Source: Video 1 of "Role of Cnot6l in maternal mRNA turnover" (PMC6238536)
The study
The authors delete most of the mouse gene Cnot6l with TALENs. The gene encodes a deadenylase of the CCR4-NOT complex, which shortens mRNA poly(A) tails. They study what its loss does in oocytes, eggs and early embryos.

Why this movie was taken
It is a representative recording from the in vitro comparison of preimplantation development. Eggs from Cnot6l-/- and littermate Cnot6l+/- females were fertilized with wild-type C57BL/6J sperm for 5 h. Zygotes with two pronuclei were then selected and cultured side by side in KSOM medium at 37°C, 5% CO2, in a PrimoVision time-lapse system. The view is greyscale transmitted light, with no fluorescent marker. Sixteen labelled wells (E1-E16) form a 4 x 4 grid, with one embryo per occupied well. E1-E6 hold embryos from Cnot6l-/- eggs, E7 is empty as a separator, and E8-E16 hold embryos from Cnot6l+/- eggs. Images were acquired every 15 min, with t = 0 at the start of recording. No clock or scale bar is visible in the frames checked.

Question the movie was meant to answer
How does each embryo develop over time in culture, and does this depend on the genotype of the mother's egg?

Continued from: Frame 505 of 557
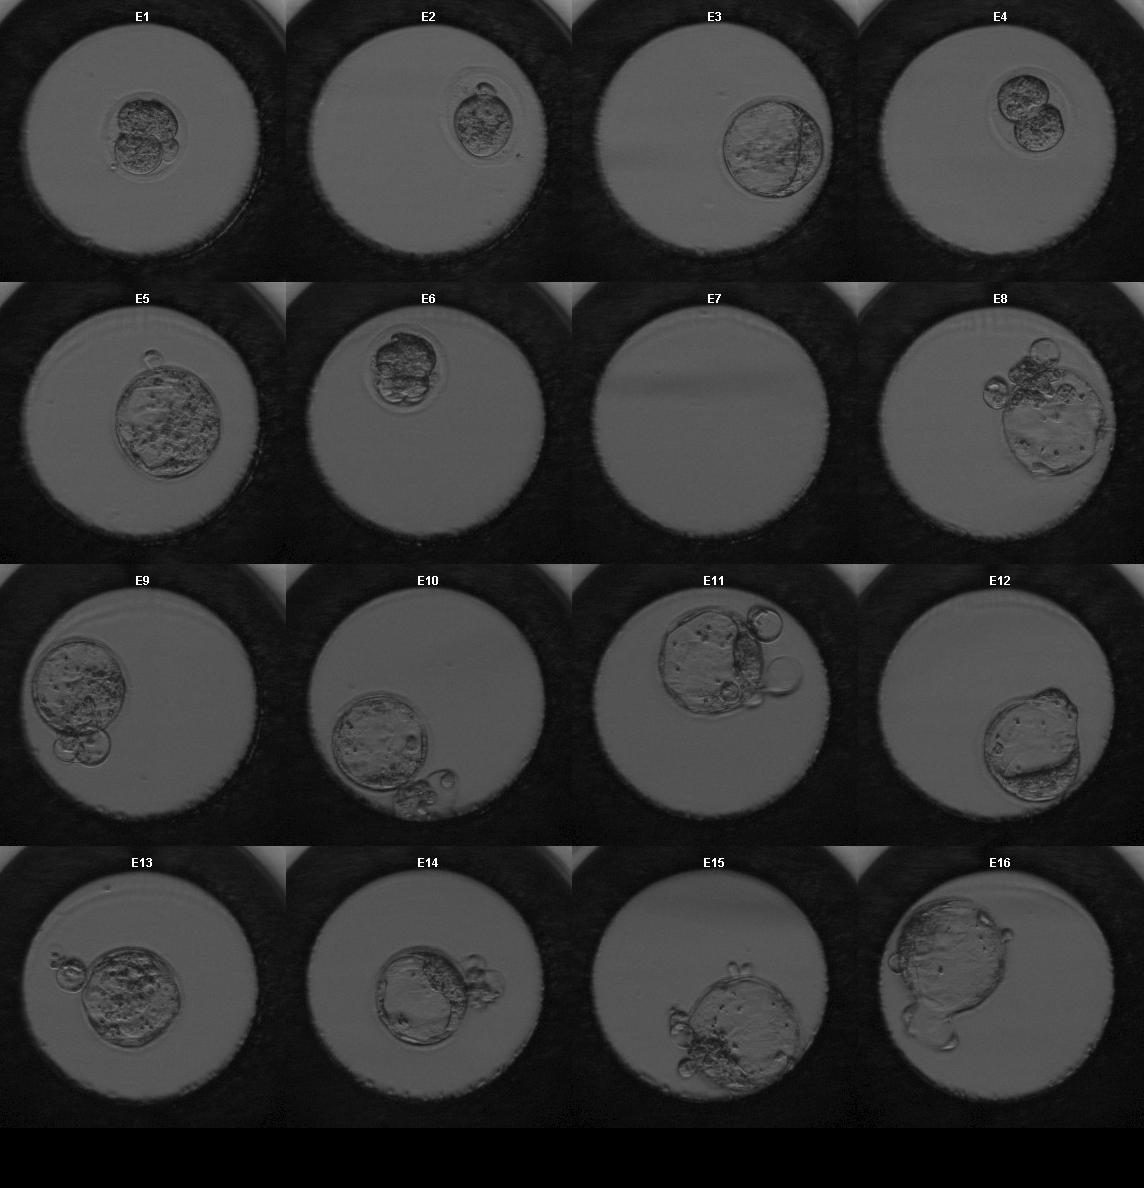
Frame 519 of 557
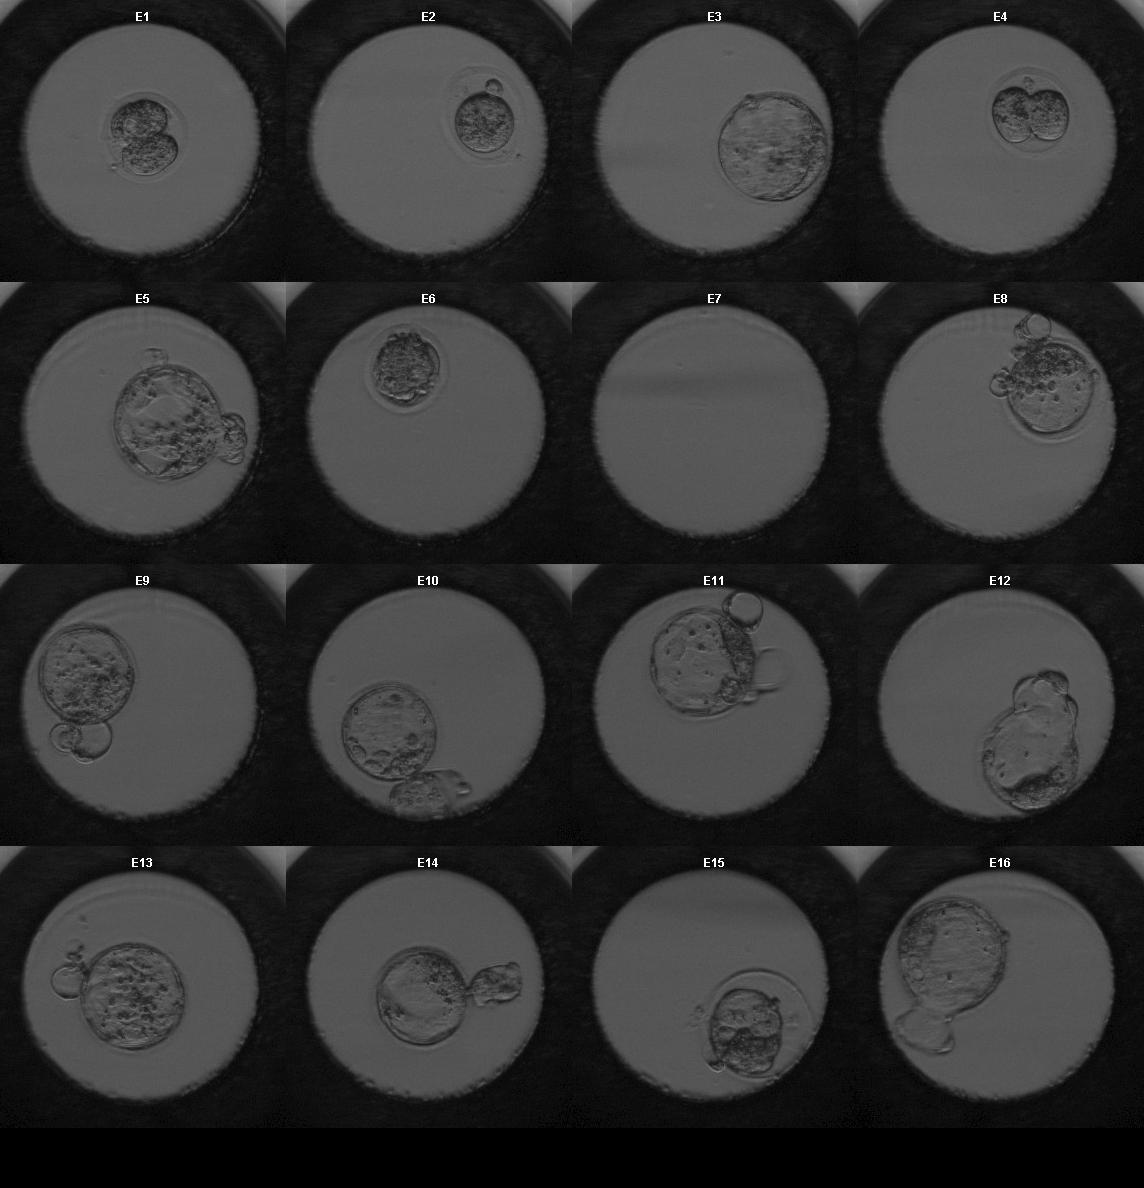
Hatching and leakage now proceed together. E15 inflates a large round vesicle outside its zona by about 127.8 h, then within half an hour loses its cavity and vesicle, shrinking inside a stretched zona. High pressure may have opened its trophectoderm junctions. By 129.5 h it is still small, though rounded clear spaces suggest early refilling. E8 also contracts away from its zona by 127.8 h and recovers only partly. E12, by contrast, re-extends a broad lobe, its probable inner cell mass still inside, so the earlier collapse only delayed its exit. The cell groups outside E10 and E14 enlarge, and E13's vesicle swells.

Among embryos from Cnot6l-/- eggs, E5 pushes a larger cell lobe through a second site between about 129 and 129.5 h, firmly supporting herniation, as its first vesicle fades. E3 expands and gains a tiny bump, perhaps starting to herniate. E6 loses its distinct lobes and becomes finely granular, through late compaction or fragmentation. E4's cells flatten together again, and E2 rounds up undivided. E1 now looks two-lobed, because its sister cells stay merged in outline and its small bud swells and then vanishes by about 129 h.

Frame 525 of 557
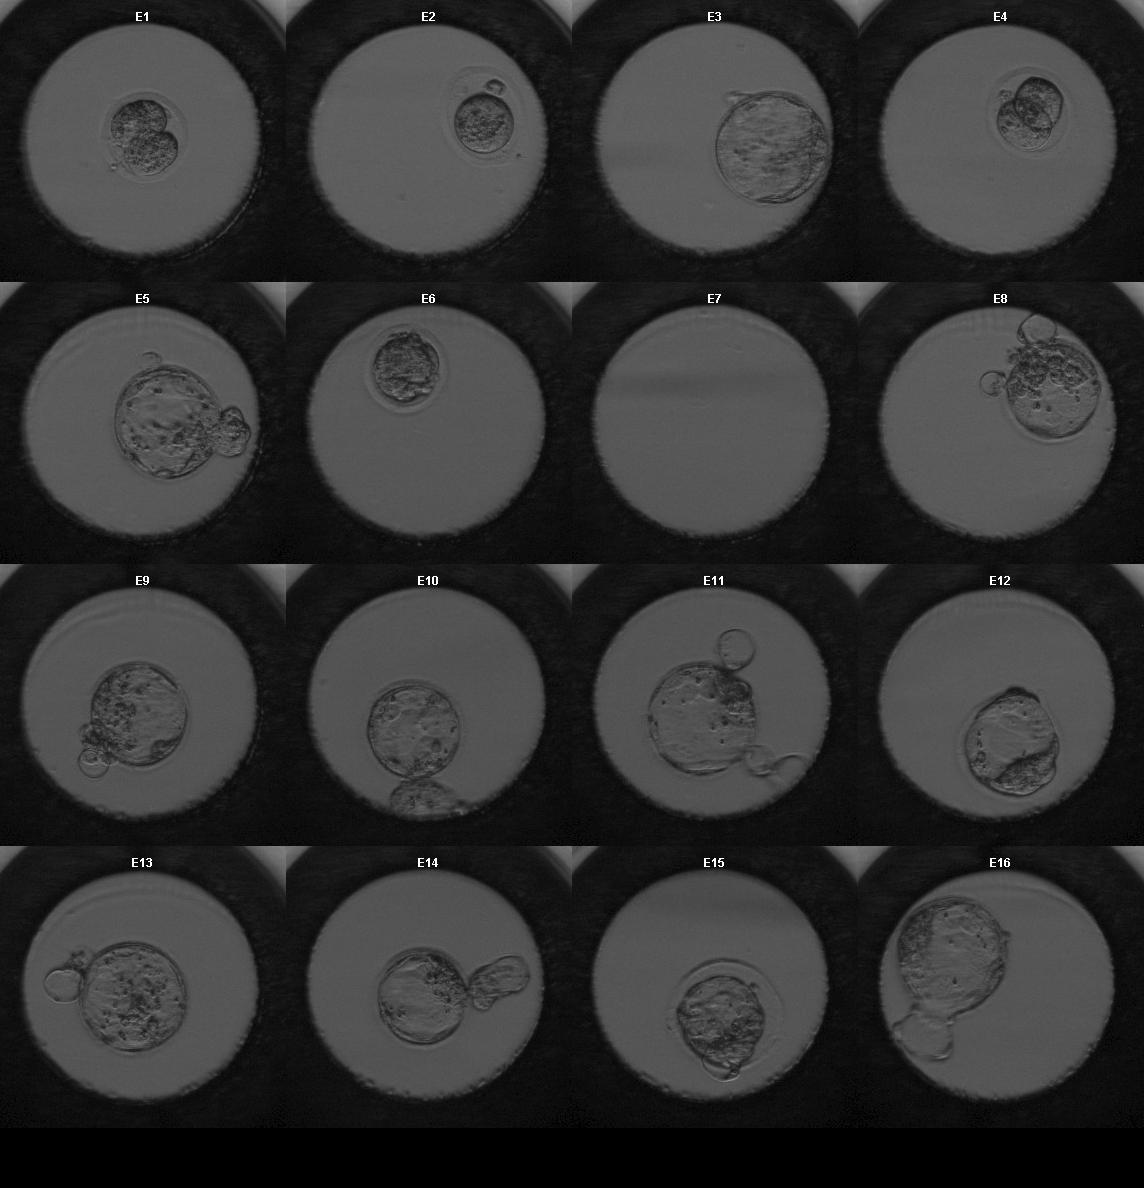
E12's hatching reverses again. It keeps its broad lobe outside the zona until about 130.5 h, then loses cavity volume and pulls nearly all of the lobe back within a single 15 min interval. Its first collapse came about 7 h earlier, so the trophectoderm can reseal and refill but cannot hold pressure for long. The exit may strain junctions there, or the cells may contract. The dense, probable inner cell mass never leaves the zona.

E15 stays contracted about 3 h after its collapse. The clear spaces do not grow into a cavity, so my suggestion of early refilling was premature. E11's body stays expanded while its lower vesicle inflates, then crumples along its stalk, pointing to local leakage. E8 re-expands, E9's lobes shrink, and E14's process unfolds.

Among embryos from Cnot6l-/- eggs, E3 and E5 remain expanded, and E5's herniated cells persist. E4's two cells roll until they overlap, without evident cleavage; E1, E2 and E6 do not advance.

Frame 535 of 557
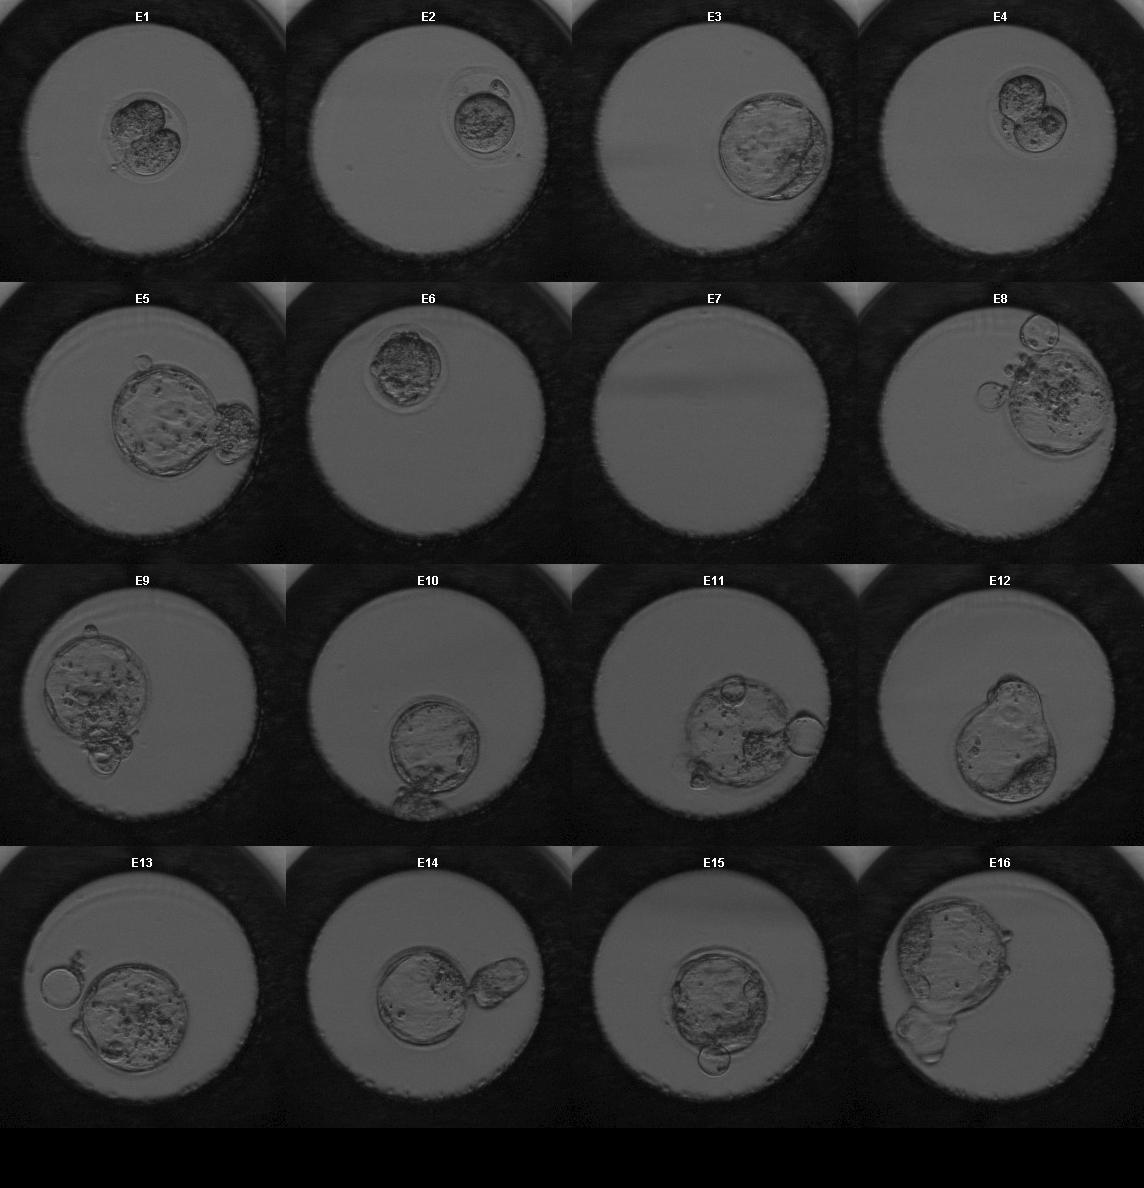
Collapsed blastocysts are refilling, so their trophectoderm can still reseal and pump fluid. E15, contracted at 131 h, enlarges gradually until it nearly fills its stretched zona by 133.5 h and inflates a small vesicle through it. Refilling was therefore slow rather than failed. E12 pushes a blunt lobe out again over about 2 h, far more slowly than it collapsed, while its dense, probable inner cell mass stays inside. E8 also expands.

Herniated parts behave separately from the bodies. E11 turns within its well as its stalked vesicle shrinks to a knob, while another vesicle stays round. E13's body shifts away from its round vesicle and keeps a pointed process, so their link may have stretched or broken. E10's body ends closer to its outside cells.

Among embryos from Cnot6l-/- eggs, E5's cell lobe enlarges. E3 stays expanded and enclosed, its small bump no longer clear, weakening the herniation reading. E4 becomes more lobed without certain cleavage; E1, E2 and E6 do not advance.

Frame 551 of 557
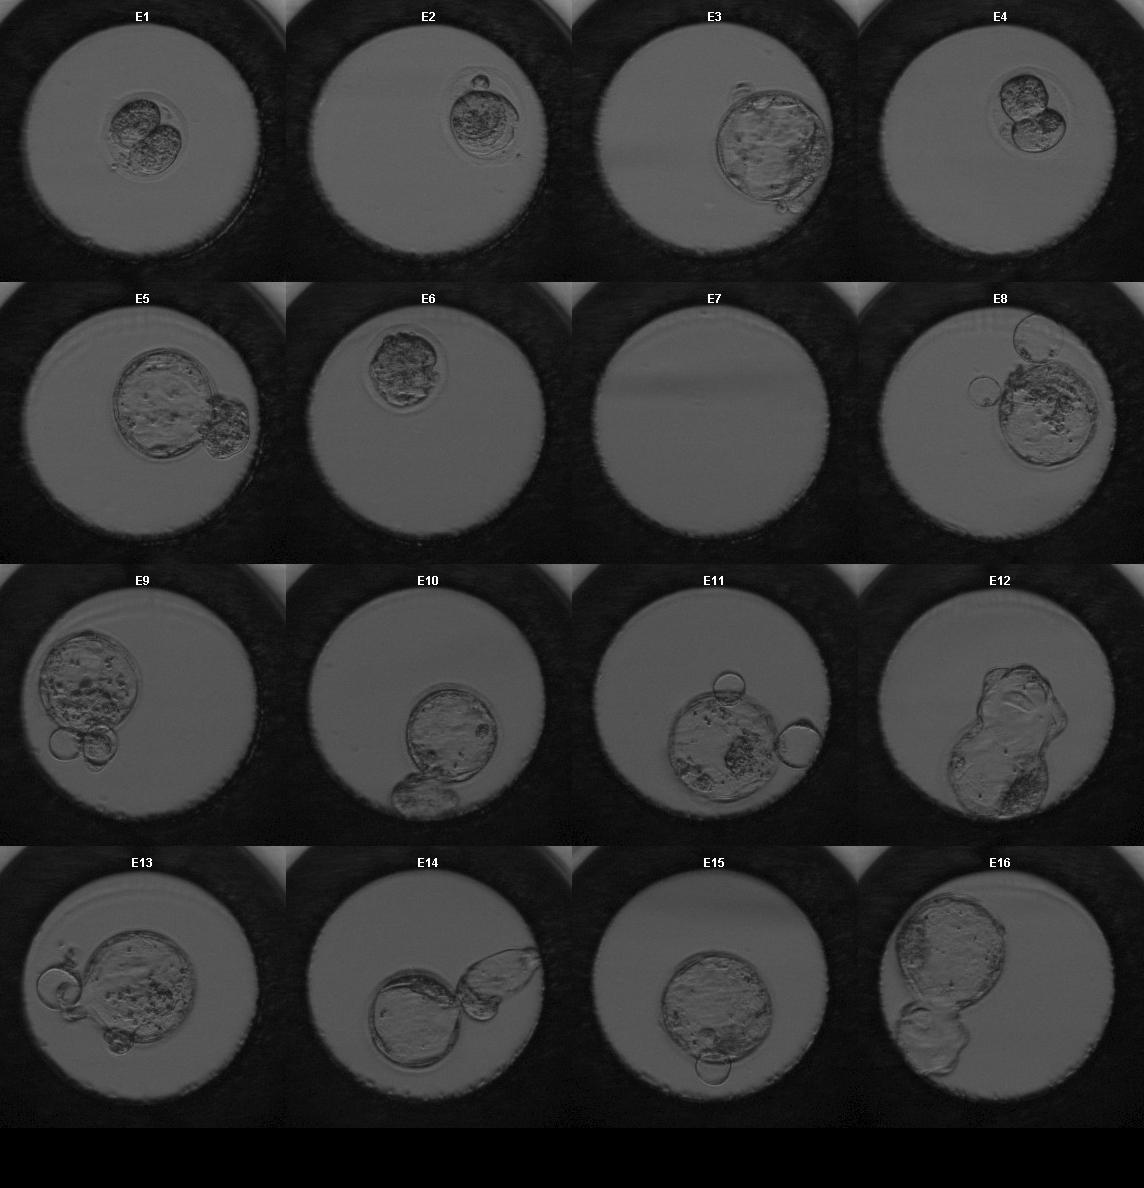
E12 is now hatching further than at any earlier point. Its blunt lobe widens steadily over about 4 h into a many-celled mass nearly as large as the part still enclosed, without the sudden collapses of before. The dense, probable inner cell mass remains inside, so mural trophectoderm still leads. E14 and E16 also enlarge their outside lobes, E10's outside cells spread into a mound, and E15 completes its refilling. Other blastocysts leak: E9 contracts inside its zona at about 134.2 h and E8 at 136 h, each within one 15 min interval. E9's crumpled lobe nevertheless resolves into two rounded vesicles by about 135 h, probably as local pumping overtakes leakage. E13's body again tapers toward its vesicle, weakening my suggestion that their link broke.

Among embryos from Cnot6l-/- eggs, E3 pushes small lobes out at two sites from about 135.5 h, reviving the herniation reading. E5 keeps its cell lobe but contracts modestly and loses its first small vesicle at 136 h, in the same interval as E8. E2 loses its smooth outline after about 136.8 h and shows a clear crescent at its edge, through blebbing or early degeneration. E6 becomes notched and ragged, favouring deterioration over compaction. E4 returns to two rounded cells, and E1 does not advance.

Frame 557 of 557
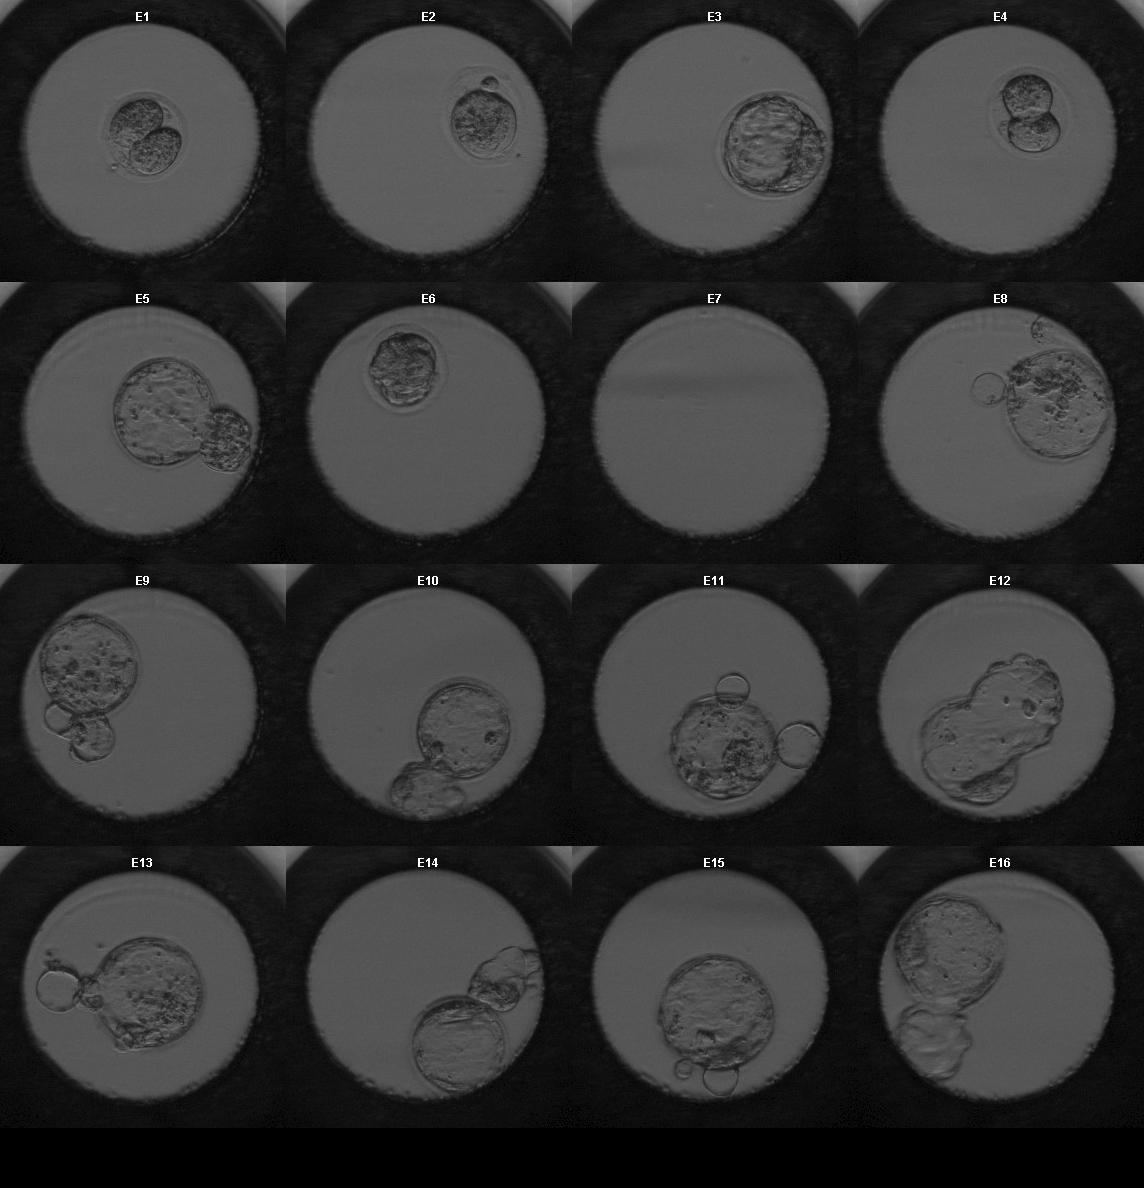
The blastocysts end the recording still cycling between pumping and leaking. E3, from a Cnot6l-/- egg, loses cavity volume within one 15 min interval, by about 138.3 h. It shrinks from its zona and its small lobes disappear, supporting herniation continuous with the embryo. It refills only partly by 139 h. E5 keeps its cell lobe.

Among Cnot6l+/- embryos, E12's outside mass widens further while its probable inner cell mass stays in the zona. E8's large vesicle shrivels to a knob as its body re-expands after its contraction, and E13 shows a clear neck to its vesicle, making a broken link unlikely. E14's body swings toward its folding lobe.

E2 smooths and E6 rounds up, weakening my suggestions of deterioration. E4 remains two-celled, and E1 looks two-lobed although one of its blastomeres had divided.

All nine Cnot6l+/- embryos cavitated and herniated, against two of six from Cnot6l-/- eggs, though none hatched fully. This fits maternal CNOT6L supporting efficient development without being essential, but numbers are small and mRNA clearance was not seen.

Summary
Each mouse zygote begins on RNAs and proteins stored in the egg, then must clear maternal mRNAs and switch on its own genome while dividing without growth. Twelve of fifteen zygotes first cleave between 14.5 and 18 h, E14 at 18.3 h and E1 at 20.3 h; E2 never clearly divides. A long two-cell stage follows, to 44 h or later. By 56.5 h all nine embryos from Cnot6l+/- eggs have left it, against only E3 and E5 from Cnot6l-/- eggs. E6 divides again only at 80.5 h, and one blastomere of E1 at 103 h. Adhesion and cortical tension probably drive compaction from about 68 h, earliest in E13. Cavities open from about 101 h, consistent with ion-driven water entry, and all nine Cnot6l+/- embryos have cavitated by 113 h. E5 cavitates by 113 h and E3 by 114.5 h. Trophectoderm then herniates through the zona while blastocysts repeatedly collapse and refill. None hatches fully by 139 h. E4 ends two-celled, E1 two-lobed, and E6 small and irregular without a clear cavity.

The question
The movie partly answers the question. It shows each embryo's course clearly, and development differs with the mother's egg genotype: nine of nine Cnot6l+/- embryos form blastocysts, against two of six from Cnot6l-/- eggs (Fisher's exact P about 0.01, treating embryos as independent). Frame 157 shows little separation except undivided E2; by frame 227 the second cleavage separates the groups; frames 453, 505 and 557 show E3 and E5 and the remainder that stalled or cleaved late. A second recording from the same study points the same way, with about three of five against nine of ten cavitating and one Cnot6l+/- embryo failing. E3 and E5 show that maternal CNOT6L is not strictly required. Small numbers, overlapping timing and unequal egg quality prevent firm causation. Transmitted light shows neither mRNA clearance nor genome activation, so the mechanism remains untested; meiotic spindle defects reported for Cnot6l-/- eggs [PMC7865253] are an alternative.

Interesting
First, the Cnot6l-/- group differs in success more than in pace. E3 and E5 make the second cleavage at 49 and 46 h and begin the third at about 68.5 and 64 h, inside the control spreads of 44-52 and 62-73 h, and trail the leaders only at cavitation. E6 cleaved first at 17 h, before several controls, yet then held two cells for over 60 h, so first-cleavage timing does not predict success. A variable maternal RNA load, or chromosome errors from meiosis, could set a threshold. Confidence is low with six embryos; single-embryo RNA sequencing with karyotyping, or CNOT6L mRNA injection into zygotes, could test it.

Second, E4 repeatedly flattens its two cells together and rounds them again from about 66 h, near the time others compact, without clear cleavage. In mouse embryos that fail cytokinesis, morphogenesis likewise continues on schedule [PMC8096435], so adhesion and contractility may mature independently of division. The shape changes are clear, their cause is not; E-cadherin and myosin imaging, with blocking antibody or inhibitors, would help.

Third, E12 and E15 lose cavity volume within about 15-30 min and refill more slowly, from under an hour to several hours, while herniated lobes sometimes deflate separately. Collapse is not confined to hatching: E8, E12 and E14 each lose volume near 108.5 h, soon after first cavitating. Junction leakage or contraction could limit expansion, and events shared between wells in one interval could reflect a disturbance. The cycles are certain, the mechanism is not; fluorescent dextran, junction imaging and ouabain could separate leakage from pumping.

